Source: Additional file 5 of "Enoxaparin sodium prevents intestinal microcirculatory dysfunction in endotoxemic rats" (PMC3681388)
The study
The authors give anaesthetised male Wistar rats intravenous lipopolysaccharide (LPS, 15 mg/kg) to induce endotoxemia, with or without enoxaparin sodium (a low-molecular-weight heparin, 400 IU/kg, injected just after the LPS), and examine small-vessel blood flow in the exteriorised terminal ileum. A sham-operated group gets neither.

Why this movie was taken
It is the example of intestinal mucosa from the LPS + Enoxaparin group; companion movies show mucosa and muscle of the sham, LPS and LPS + Enoxaparin groups. The gut was opened to expose the mucosa, which was filmed with a sidestream dark-field video microscope at 240 minutes. No dye is used: the tissue is lit with green light, which hemoglobin in red blood cells absorbs, so blood-filled capillaries and venules look dark on a grey background. Single greyscale panel with black side bars. The paper's sequences were 10 s long; the frame interval of this file is not stated, and no clock or scale bar is visible in the frames supplied.

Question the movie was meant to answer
What is the state of the small vessels and the blood flow in them in the mucosa of a rat given LPS and enoxaparin?

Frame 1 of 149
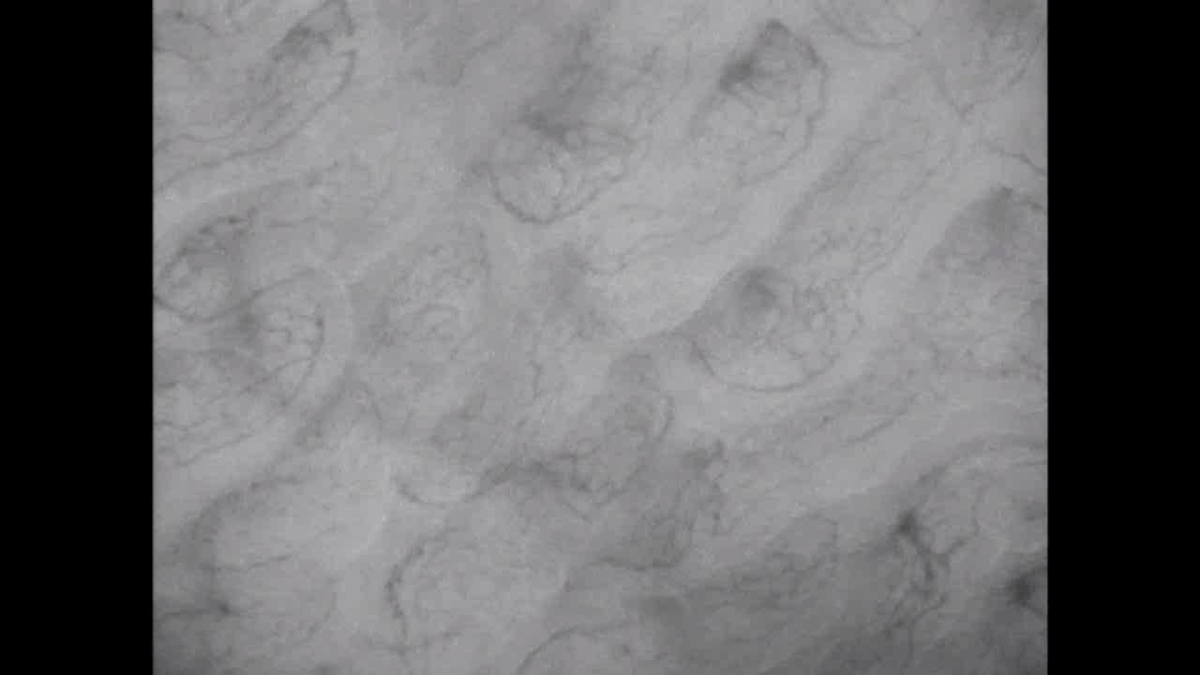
The villi of the terminal ileum lie side by side here as tongue-shaped folds, each with its own small circulation. In rat villi generally, an arteriole climbs to the tip and breaks into a capillary mesh just beneath the epithelium, which a venule drains; this supplies the absorbing cells and carries nutrients away. The contrast is hemoglobin, so the frame maps where red cells are, while the bloodless epithelium probably forms the pale borders around the villi.

Four hours after LPS, this bed is under test. LPS is known to activate endothelium and leukocytes and to induce tissue factor, so leukocyte adhesion, microthrombi and low perfusion pressure can all stop capillary flow. Enoxaparin, through antithrombin, inhibits mainly factor Xa and, less strongly, thrombin, so it could keep these vessels open.

At this moment many villi still hold red cells: several have a continuous marginal vessel curving around the tip with a fine mesh inside, and darker patches probably mark collecting venules or deeper pooled blood. Other villi, especially in the central cluster, show only faint or broken capillary segments, which may be empty of red cells or simply out of focus. Filling does not prove flow, since a stalled capillary also looks dark; only red-cell movement in later frames can separate them.

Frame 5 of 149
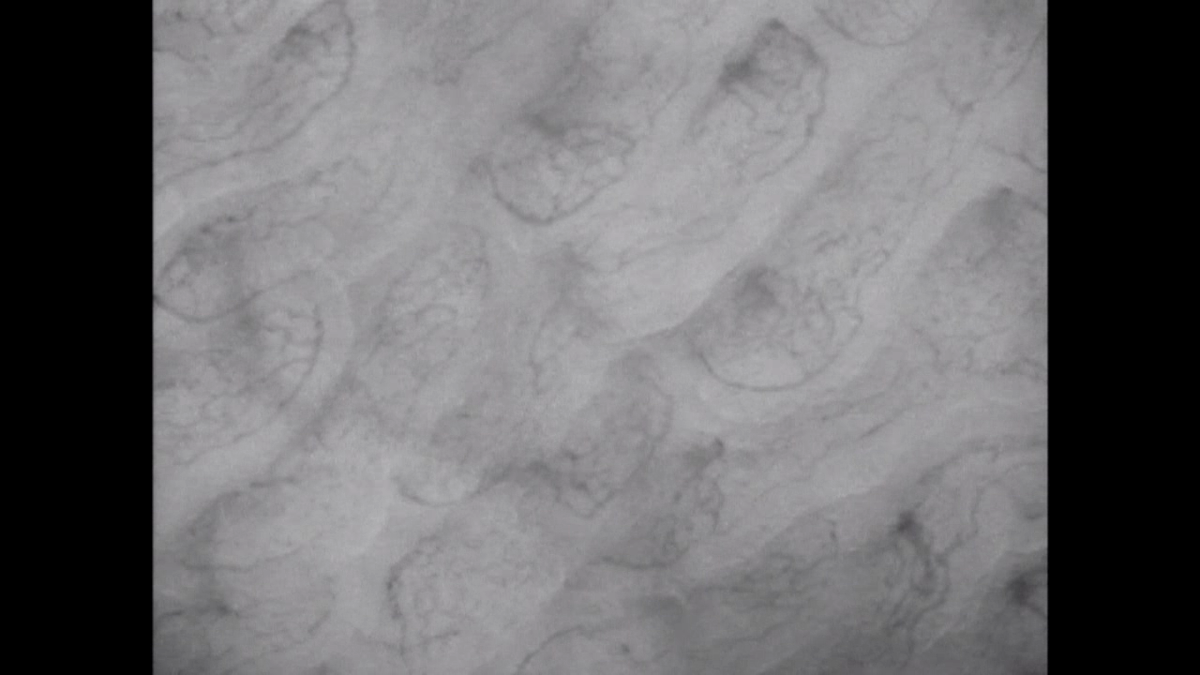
The villi mostly keep their red-cell filling over this short interval. The same marginal vessels arch around the tips with no visible change in calibre, and the dark, probably venular, patches persist. If the file spans about 10 s, these frames cover only about a quarter of a second, too short for vessel tone or a growing clot to alter the bed much, but long enough for flowing red cells to move along a capillary.

One vessel may be doing that. The branch that arches into a dark, probably venular, junction starts faint along its middle and darkens over these frames, the part farther from the junction first. Red cells refilling it on their way to the junction would do this. The first frame was coarsely compressed, so part of the gain may be clearer rendering, as is probably true of the capillary loops that now look more continuous; some of the "broken" capillaries in my first note were therefore probably intact. Elsewhere an unchanging dark line fits either steady flow, with closely packed red cells, or a stalled column, so enoxaparin's effect remains open.

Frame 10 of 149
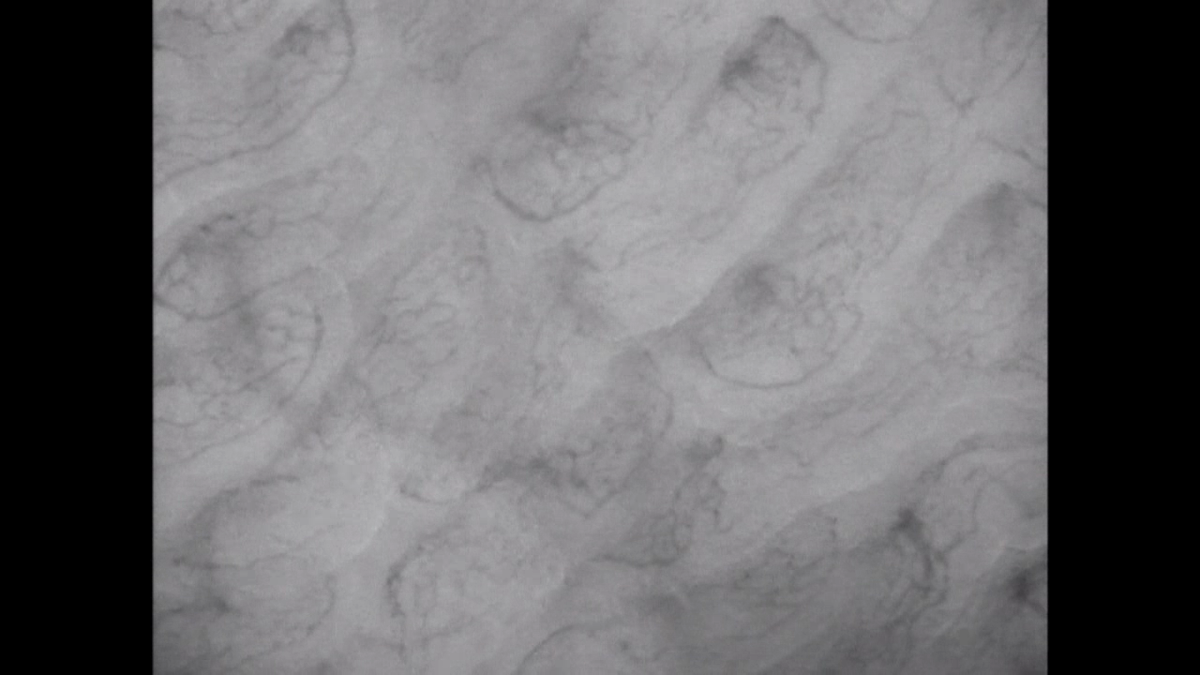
Red cells are moving in at least one villus. In a villus beyond the arc-shaped one, whose dark patch caps one end, a short pale break appears at the far end of the marginal vessel and travels along it toward the cap, while the vessel behind it darkens again. A focus change would fade the vessel in place, so this stepwise shift is a stretch poor in red cells being carried along: plasma, or possibly a single leukocyte, since the break is short. The movement toward the dark patch supports my guess that such patches are collecting venules.

The branch arching into the dark junction also finishes darkening and is now a nearly continuous column, so its earlier faintness was not lasting loss. The other large marginal vessels keep their calibre and filling, and the dark patches neither spread nor clear. A full vessel need not be flowing, so flow elsewhere is still open, and these frames cannot separate enoxaparin's effect from ordinary variation among villi.

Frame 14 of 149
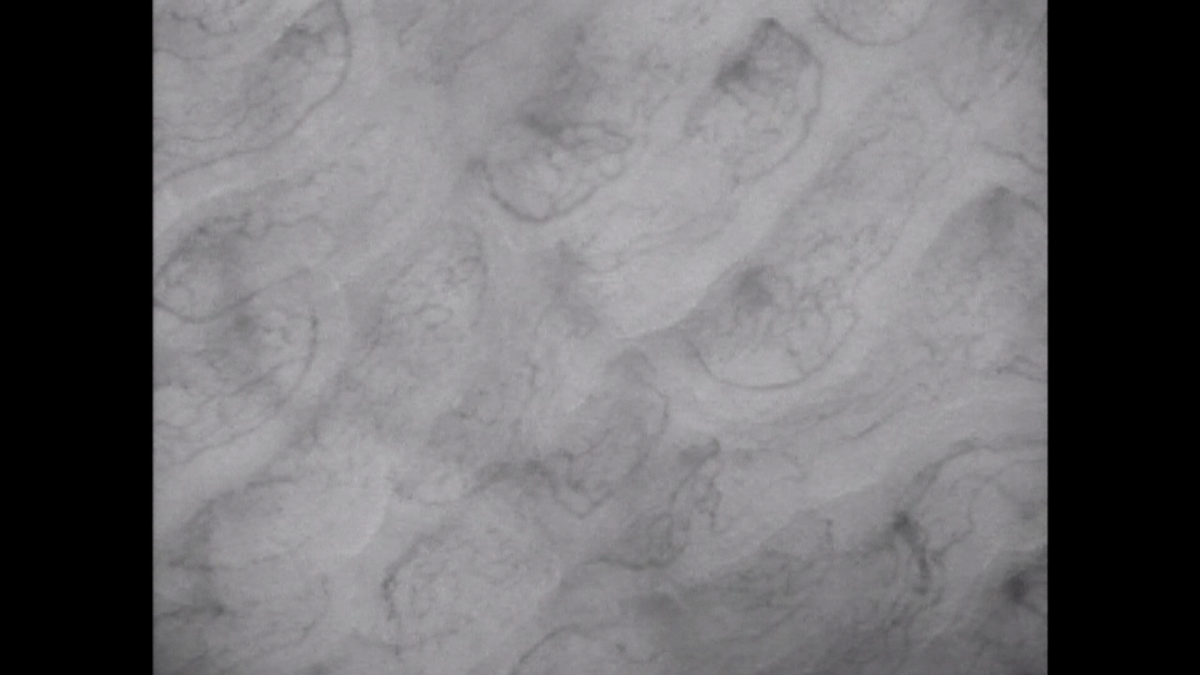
Flow continues in the dark-capped villus. The pale break I was following has passed the middle of its marginal vessel and reaches the shoulder near the dark cap, and the column is whole again behind it. So this vessel carries blood steadily in one direction, with no fixed plug along the stretch the break has crossed.

Nearer the central villus, the short hooked vessel beside the neighbouring villus loses contrast and becomes a thin, broken line, the paling passing toward its curled end; fewer red cells are probably passing there for the moment. The central villus's marginal vessel darkens briefly and stays traceable down to the V-shaped bend at the tip. The whole mucosa shifts and snaps back in these frames, however, so movement and refocusing could explain that brief darkening.

The larger marginal vessels elsewhere hold their filling and calibre, without a front I can follow.

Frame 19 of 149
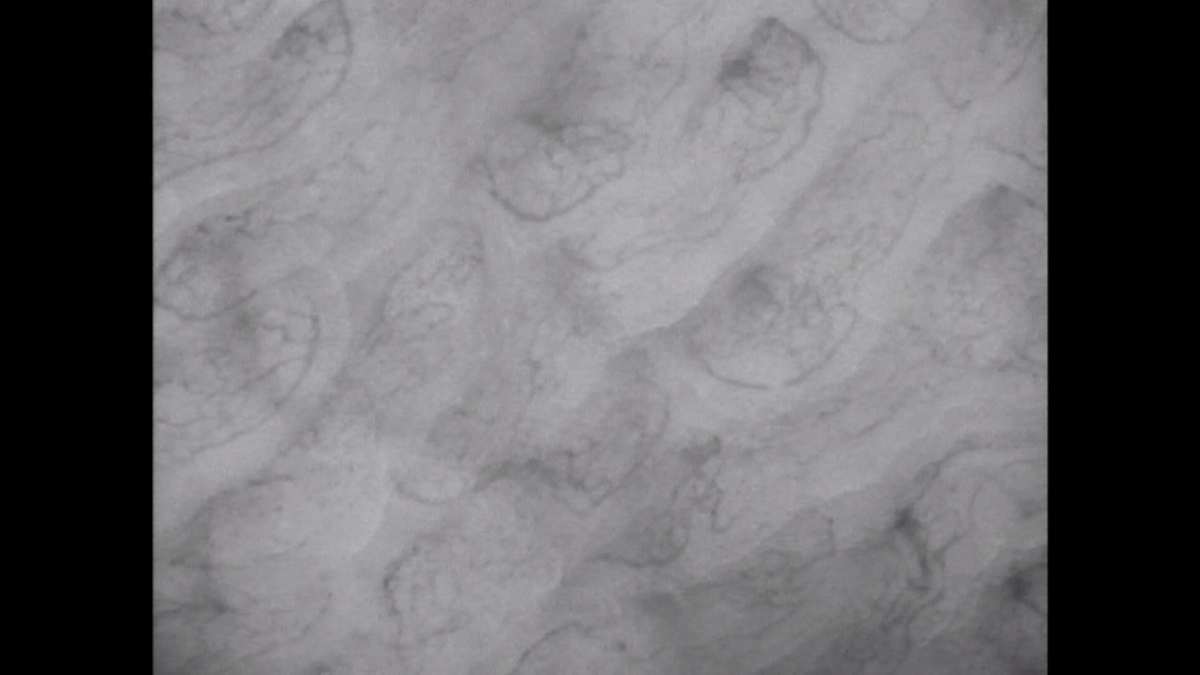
Blood is now visibly moving through a second villus. In the arc-shaped villus just beyond the central one, the marginal vessel starts as a nearly continuous dark arc. A pale break then appears in its limb nearest the central villus, and over the last frames it passes down that limb and around the bottom of the arc, while the vessel behind it darkens again. A focus change would fade the arc in place, so this stepwise shift is best explained by a stretch of vessel poor in red cells being carried along. The break is probably plasma between red-cell trains, though a leukocyte, which lacks hemoglobin, would also look pale. As the break reaches the bottom, a second one is already entering the same limb.

This gives a direction in this vessel and argues against a stalled column or an occluding clot here. In the dark-capped villus the earlier break leaves along the vessel toward the cap. Other villi keep their filling without a front I can follow, and open vessels in one bed cannot be credited to enoxaparin.

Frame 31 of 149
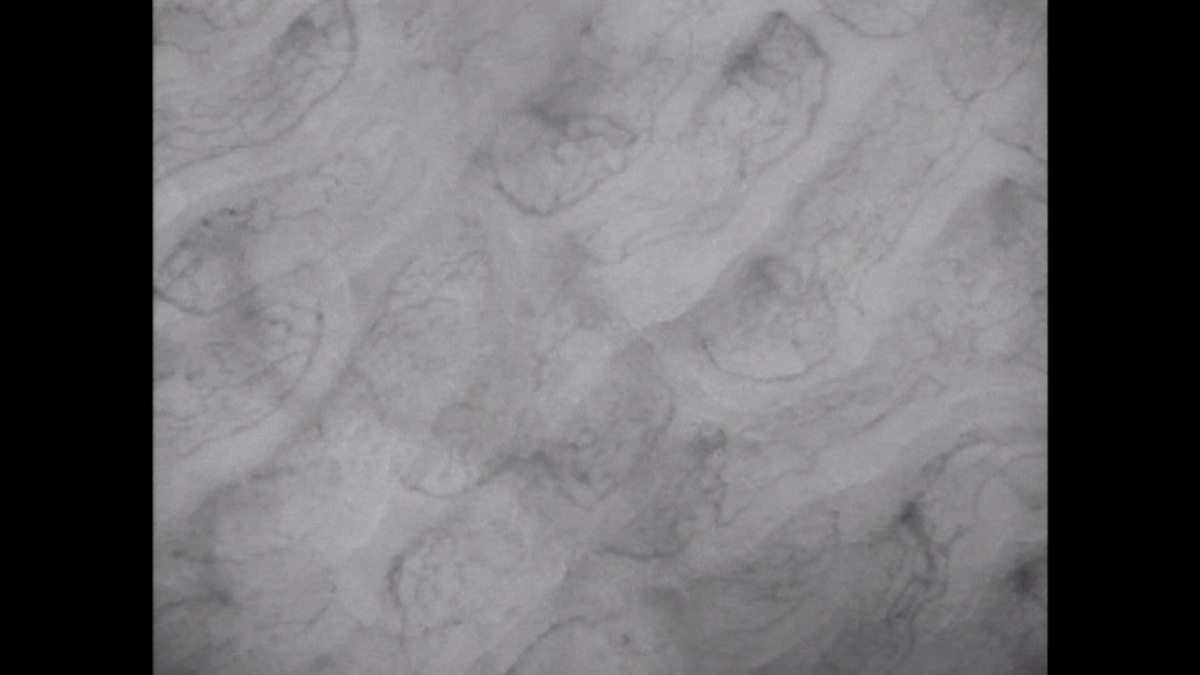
Red cells keep passing through the arc-shaped villus in separate trains, so flow here is more than a single event. The first plasma gap leaves around the far side of the arc, and the second follows it within a couple of frames along the same course, with a short dark train riding between them. The limb nearest the central villus then refills and stays filled. Beyond the bottom of the arc, the far limb thins and stays sparse for the rest of the interval, probably because fewer red cells reach it behind the gaps. Such quick clearing and refilling in one direction argues against a fixed plug.

The central villus's marginal vessel keeps its course down to the V-shaped tip. Its small changes in darkness are too slight to read as passing trains. The villi shift together in the latest frames, probably from breathing or gut-wall movement, and the blur that comes with this makes fine contrast less reliable. Other marginal vessels and dark patches stay filled.

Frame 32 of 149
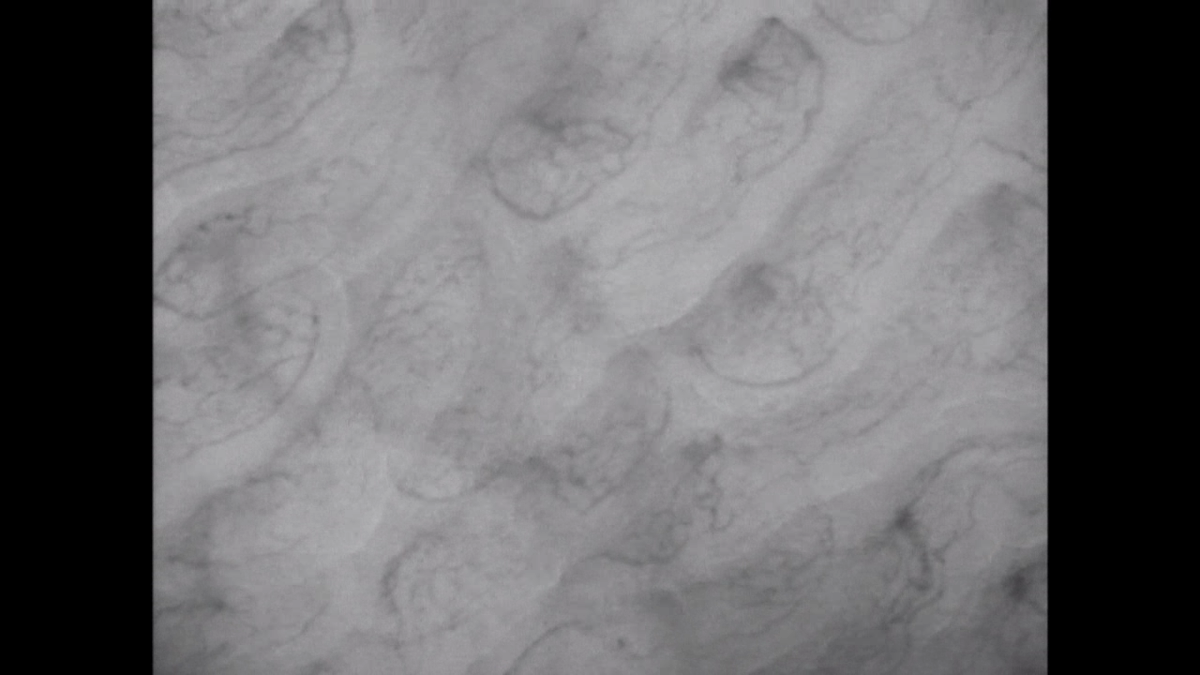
Across this single-frame step, the mucosa mostly moves as one piece. The villi and their vessels snap back together by a similar small amount without changing shape, so breathing, gut-wall contraction or slight probe movement is the likely cause, not a change in vessel calibre or perfusion.

Within that shared shift, no branch clearly gains or loses red cells. The hooked vessel and the central villus's V-shaped vessel look slightly different in crispness, as movement blur would produce, but they are about as well filled as before. The arc-shaped vessel stays filled along its near limb and bottom, and its far limb is still sparse. One step adds little to the earlier evidence of flow. No vessel is convincingly lost, and enoxaparin's contribution remains untested here.

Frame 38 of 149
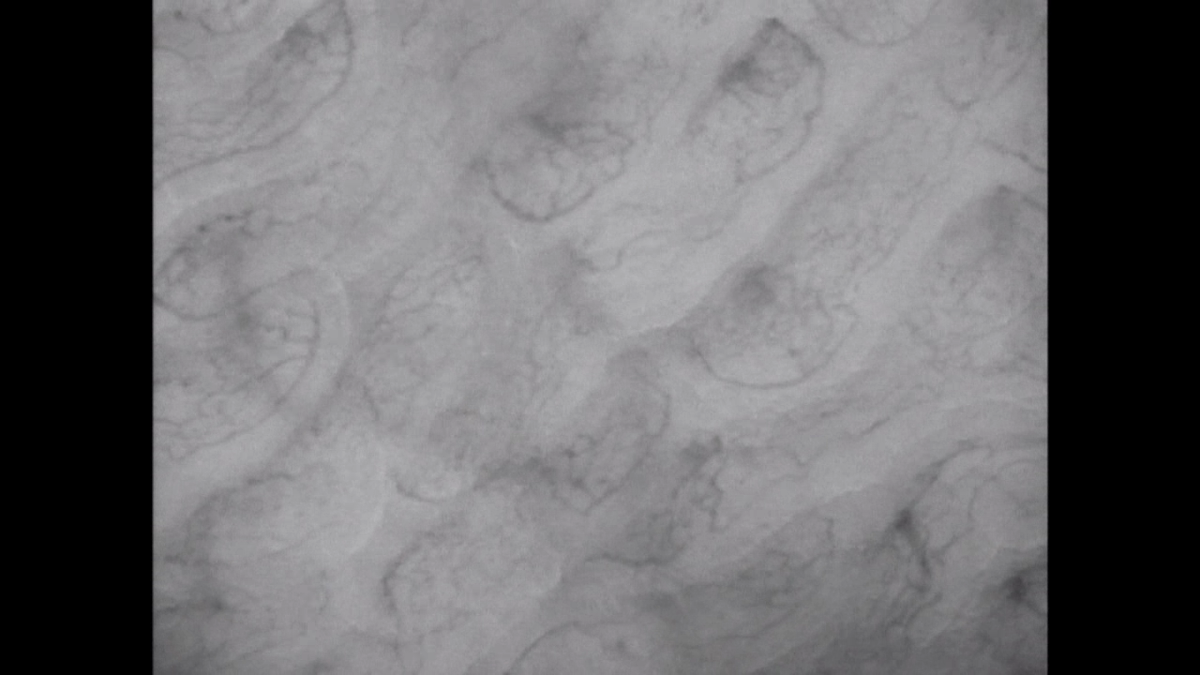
The arc-shaped villus recovers its full red-cell supply. Its far limb, left sparse behind the two plasma gaps, darkens again over these frames until the marginal vessel is nearly continuous from end to end. Refilling without any change of course or calibre means the sparse stretch was a lean period in red-cell supply, not a lost vessel.

The branch arching into the dark, probably venular, junction stays a continuous column. A short vessel in the fold between the villi changes from a faint line to a darker one midway and then eases back; varying red-cell content would explain this, though no group can be followed along it and the mucosa is still settling after its last shift. Marginal vessels around the other villi persist, and none visibly drops out. That fits an open bed, but does not show that enoxaparin kept it open.

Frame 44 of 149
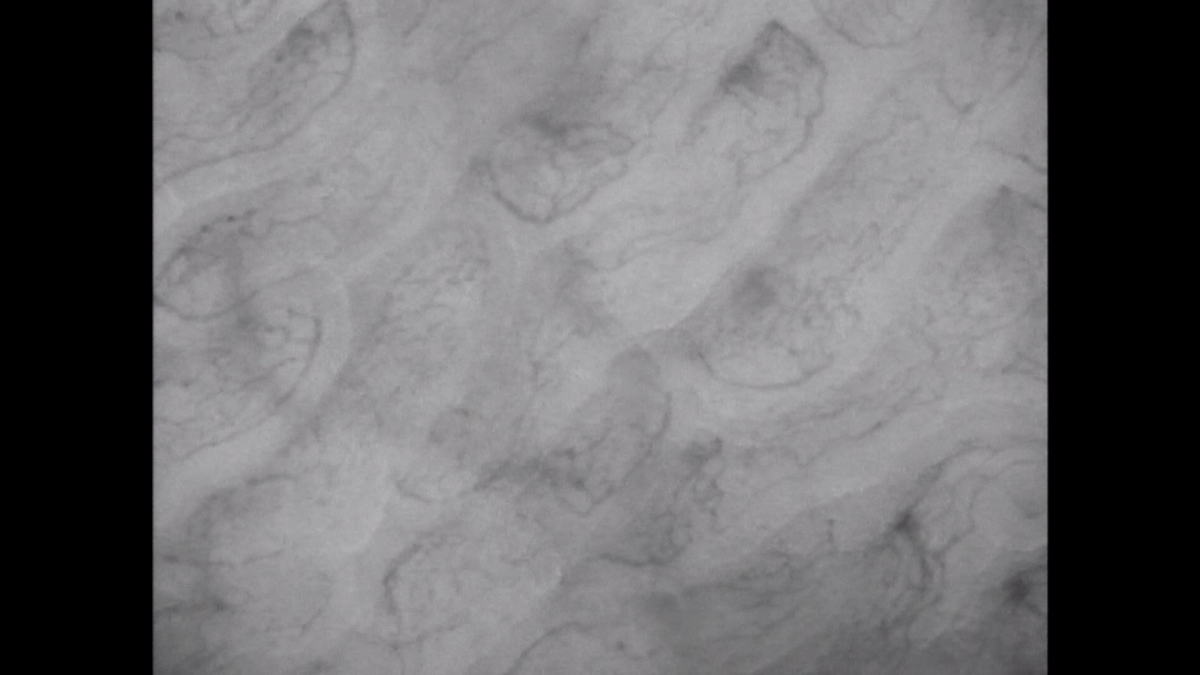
The marginal vessel of the arc-shaped villus carries another complete red-cell train, giving the clearest evidence yet of flow here. Its limb nearest the central villus first empties of red cells while the bottom of the arc is still filled. A new dark column then enters that limb, and its leading edge advances frame by frame around the bottom until the arc is nearly continuous again. The direction matches the gaps I followed earlier, so plasma and red cells are passing through an open channel, with no fixed plug along this stretch.

The gap spans much of the limb, too long for a single leukocyte, so it is mostly plasma. Uneven red-cell sharing at an upstream branch could create it, since red cells tend to enter the faster branch at a fork and can leave the slower one nearly empty (PMC5114676), or a slow leukocyte could be holding red cells back; neither is visible.

The marginal vessels of the villi above stay filled, without a front to follow in these frames. This intermittent supply shows patency, not an effect of enoxaparin.

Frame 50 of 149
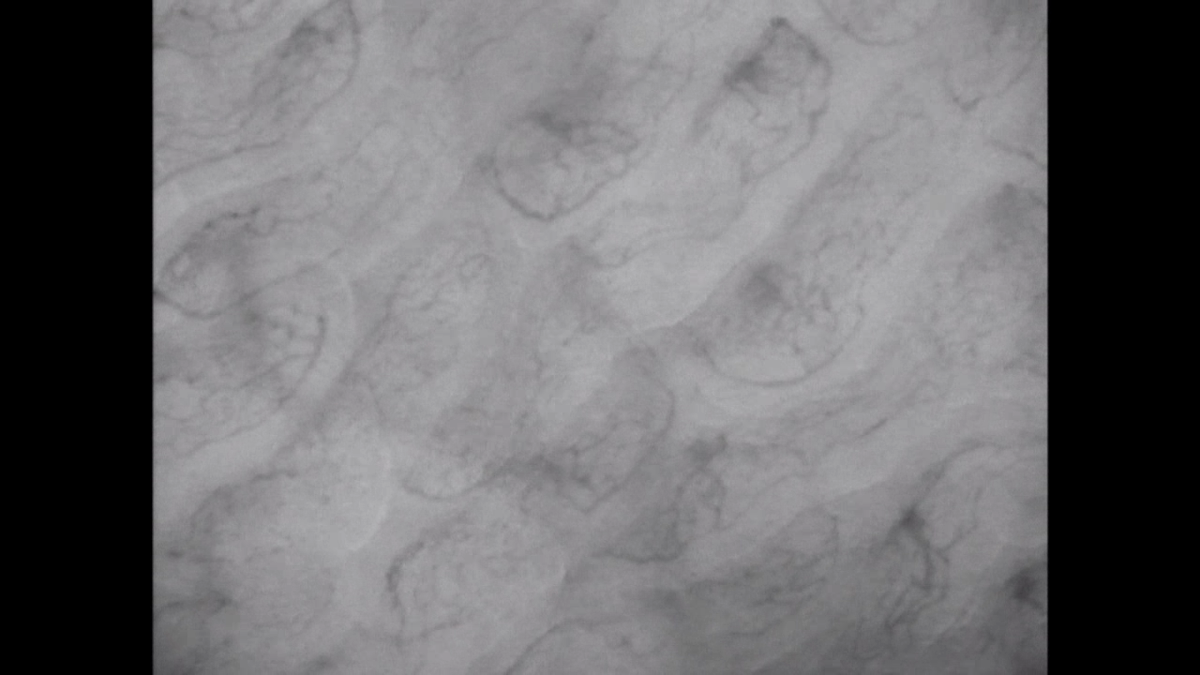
Another villus shows moving blood. In the dark-capped villus, a pale break enters the far end of the marginal vessel and travels toward the cap, reaching about the middle of the vessel by the end, with the column closing behind it. This repeats the earlier passage in the same direction, so flow here is sustained. In the large villus farthest from the dark junction, a similar break runs along the long marginal vessel toward its dark patch. These are the first frames to show flow there.

The arc-shaped marginal vessel stays filled along its near limb and bottom after the last train, while the tail of the gap clears from its far limb, which then refills. No new gap enters. The central villus's marginal vessel stays traceable to the V-shaped tip; its slight fading coincides with a shift of the whole mucosa and may be blur. Marginal vessels elsewhere show no lasting dropout.

